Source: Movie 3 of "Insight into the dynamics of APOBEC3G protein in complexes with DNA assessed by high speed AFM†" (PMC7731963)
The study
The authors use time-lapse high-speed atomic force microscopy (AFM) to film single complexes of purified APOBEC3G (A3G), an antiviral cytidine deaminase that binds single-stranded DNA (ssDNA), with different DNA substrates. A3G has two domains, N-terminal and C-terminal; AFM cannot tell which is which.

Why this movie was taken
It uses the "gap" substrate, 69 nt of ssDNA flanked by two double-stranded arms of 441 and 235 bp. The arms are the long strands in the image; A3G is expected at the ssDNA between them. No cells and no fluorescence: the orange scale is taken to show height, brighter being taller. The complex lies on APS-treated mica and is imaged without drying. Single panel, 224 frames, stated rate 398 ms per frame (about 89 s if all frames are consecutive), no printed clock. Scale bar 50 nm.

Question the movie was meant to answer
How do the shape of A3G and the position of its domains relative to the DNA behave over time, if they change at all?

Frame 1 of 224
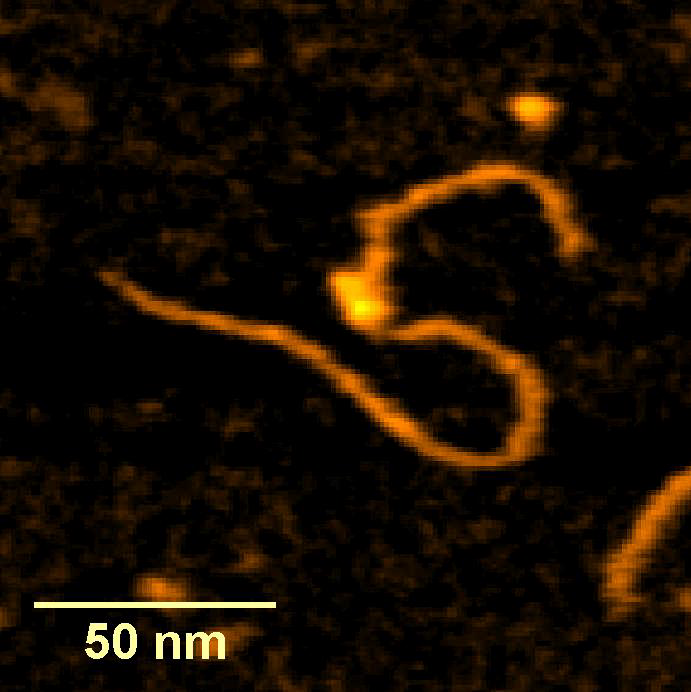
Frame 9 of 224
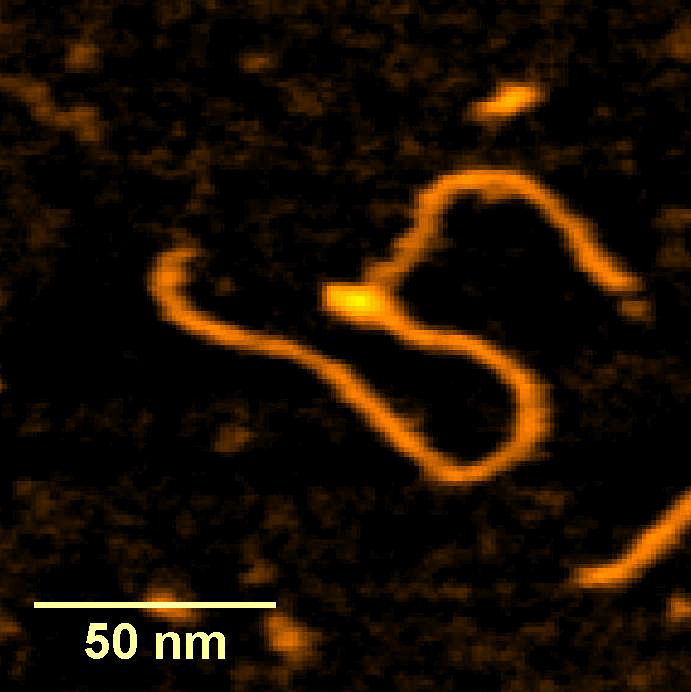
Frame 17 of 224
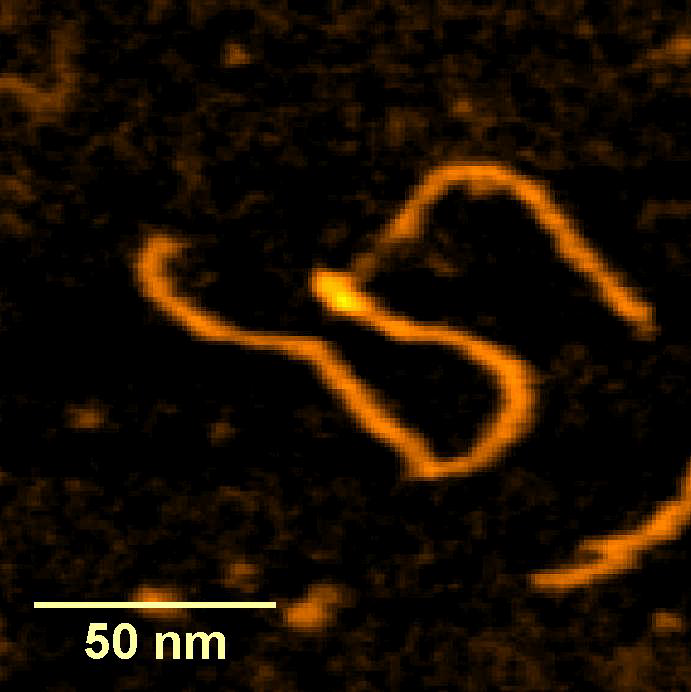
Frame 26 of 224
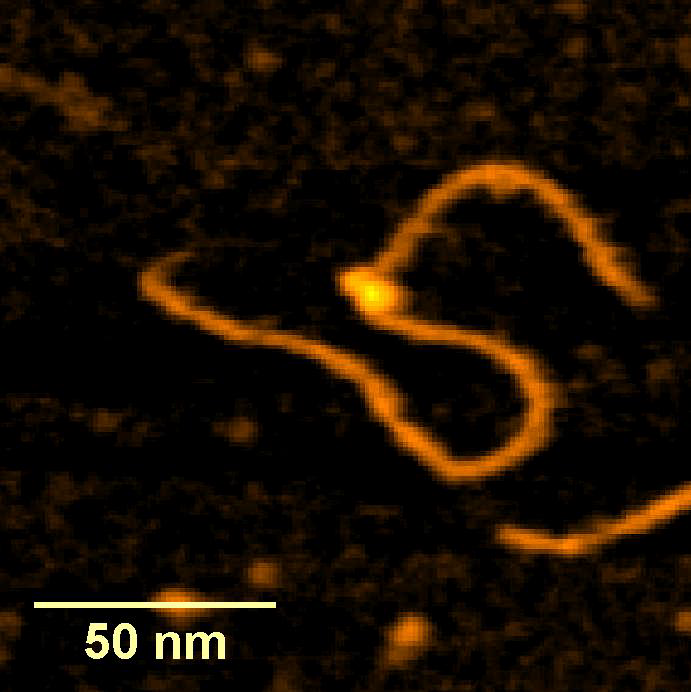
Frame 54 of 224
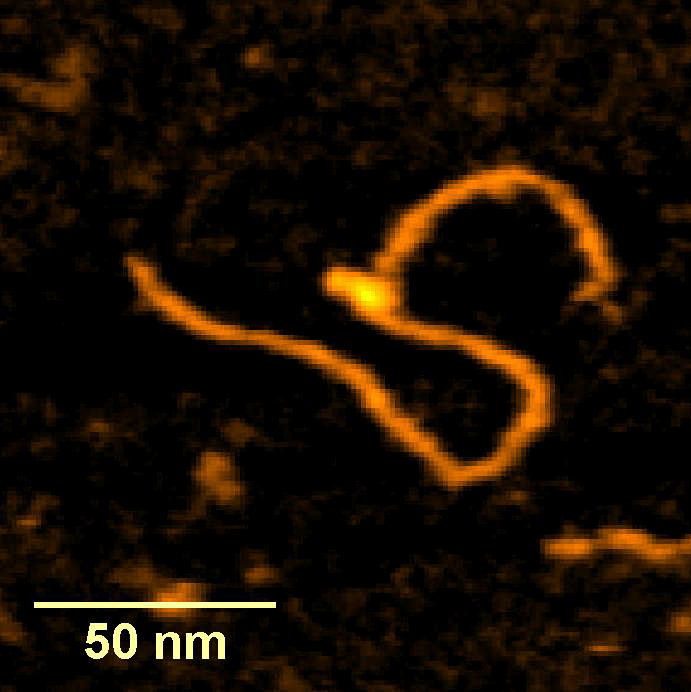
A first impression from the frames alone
DNA path through A3G changes from a V to an in-line path, with no return to the first layout. Frames: up to about frame 63 both arms meet A3G near the same side, and a lower lobe projects away from both arms (9, 45, 54, 58). In the middle of the movie the taller part faces outward or the body is compact (64-146). From 147 the arms mostly enter at opposite ends of a two-lobed body (147, 153, 179-224), with rounding and reopening at 162-175. The projecting layout is not seen again in the sampled frames or the notes. Inference: lobe motion is reversible within each phase, but the DNA entry and exit points appear to be reorganised in one direction. One lobe may start free and later engage ssDNA, so that both lobes lie between the duplex ends. Gradual trapping on mica, or chance in a single molecule, could give the same order.

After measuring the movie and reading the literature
Antiviral protein's free lobe settles between DNA arms
In the one filmed molecule that can show it, the lower lobe of the antiviral protein A3G first sticks out away from its DNA, later lies on the other side, and ends lined up between the two DNA arms without a clear return before the film stops; the paper already shows the first and last shapes but not their one-after-another order.

What is missing comes first: this is one A3G complex making one passage. No second gap complex, raw heights, one-domain protein or weaker surface was available, and the one contact test I could run, the height ratio, did not support the binding reading over all frames.

A3G is a two-domain antiviral protein that grips single-stranded DNA. The film follows it at a 69-nt gap between two duplex arms. The first reader saw a lobe projecting outside a V of DNA give way to a two-lobed body between the arms.

The geometry is real. Arm entries, traced in 224 of 224 frames, were 6.1 nm apart in frames 1-63 and 12.6 nm from 147, with intermediate values between, in the same order at five of five thresholds. Protrusion passed 8 nm in 31 of 63 early frames and 0 of 161 later ones. Against this, two high thresholds leave 17 and 37 later frames above the early median, and a cruder direction classifier called 38 of 78 late frames projecting; on inspection the upper arm enters the lobe in such frames. The DNA stays bent; only the entries become opposed.

The change is stepwise. At 63-64 the lower lobe goes from outside to inside the V, unless the lobes exchange heights. It then appears to swing about the taller lobe, which stays by the long arm, and meets the short arm from about 129. The body elongates at 147, rounds in 160-175 and re-extends. The complex also shifts across the surface.

The source paper already shows the end states in Figure 7, as one domain unbound (21-56) and both bound (175-196). It calls unbinding transient and does not state their order in this movie. Its height-ratio argument is weak here: 1.28 early and 1.30 late over suitable frames, although most of its selected frames lean its way. Displayed colour is not raw height, so this is a caution, not a refutation.

Second-lobe engagement remains the likeliest cause, in keeping with tweezers and SAXS work. Irreversibility is not established. Late axis steps fall to 1.7 degrees, as expected for tighter binding, for sticking to mica, or partly for a longer body being easier to orient. The visible short arm loses about 12 nm, so the lobe could lie partly on duplex. Two of two other movies have one arm and cannot test it.

Next: the same trace on many gap complexes, with raw heights, one-domain proteins and a weaker surface.

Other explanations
1. Trapping on mica, with or without tip influence (about 25%; can coexist). For: median axis step falls from 5-10 deg (1-63) to 3.2, 3.1 and 1.7 deg (176-224) while DNA steps do not fall consistently. Against: axis steps first rise to 15-25 deg (86-146) when the body is compact, and a longer body gives a better-defined axis; so the fall is partly measurement. HS-AFM can disturb strong binding in another system (abstract only, PMC7496922).
2. Chance order in a reversible process. Not weighed against the cause above: it concerns only the no-return part, and with 1 passage it cannot be excluded.
3. Dim lobe on or beside the upper duplex (about 15%). For: visible upper arm from entry to tip falls from about 72 to 60 nm. Against: most of the fall is present by 113-146; intermediate blocks fluctuate (65.6, 72.0); tip tracing is uncertain.
4. Lobes exchange height at 63->64 rather than swing: not excluded at one frame per 0.4 s.
5. The DNA slides over the surface and the protein follows. The bright lobe to fixed-column distance changes most strongly of all measures (79% of variance, change-point 114). Lower contour total is roughly constant at 144-146 nm to frame 146, so the arm moved along its path. This can contribute but does not itself explain the frame-64 flip.
6. Splice or stage drift: unlikely. Upper-arc landmark stays within about 30 px (about 6 nm); no unusual frame difference at 64.

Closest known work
Nearest: PMC7731963 (source, opened): same molecule, both end states and the same meaning. Left as new: only their temporal order and the entry-point trace in this 1 complex.
PMC6946564 (passages opened): optical tweezers; NTD holds ssDNA over about 100 s, CTD transiently interacts and compacts it. Same one/two-domain idea; no lobe positions.
PMC9505750 (passages opened): SAXS model with ssDNA on both domains; static.
PMC4621513 (passages opened): AFM force spectroscopy, two binding modes needing long ssDNA; no time course of layout.
PMC5605669 (abstract only): fast-to-slow binding by oligomerisation; different cause.
PMC7496922 (abstract only): HS-AFM tip effects in another system.

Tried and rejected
First segmentation of entries gave 1-9 contacts per frame; replaced by minimum-cost arm tracing. First full-arm script crashed; replacements traced few late long-arm tips (0 of 16 in frames 209-224), so late lower-arm totals are not used. The lobe-direction classifier disagreed with no-return (38 of 78 late frames 'projecting') and was set aside after viewing frames, as it ignores arm entry. A height rise of the dim lobe on engagement was sought and not found in 9 of 9 settings. Splice, drift and duplicate frames rejected.

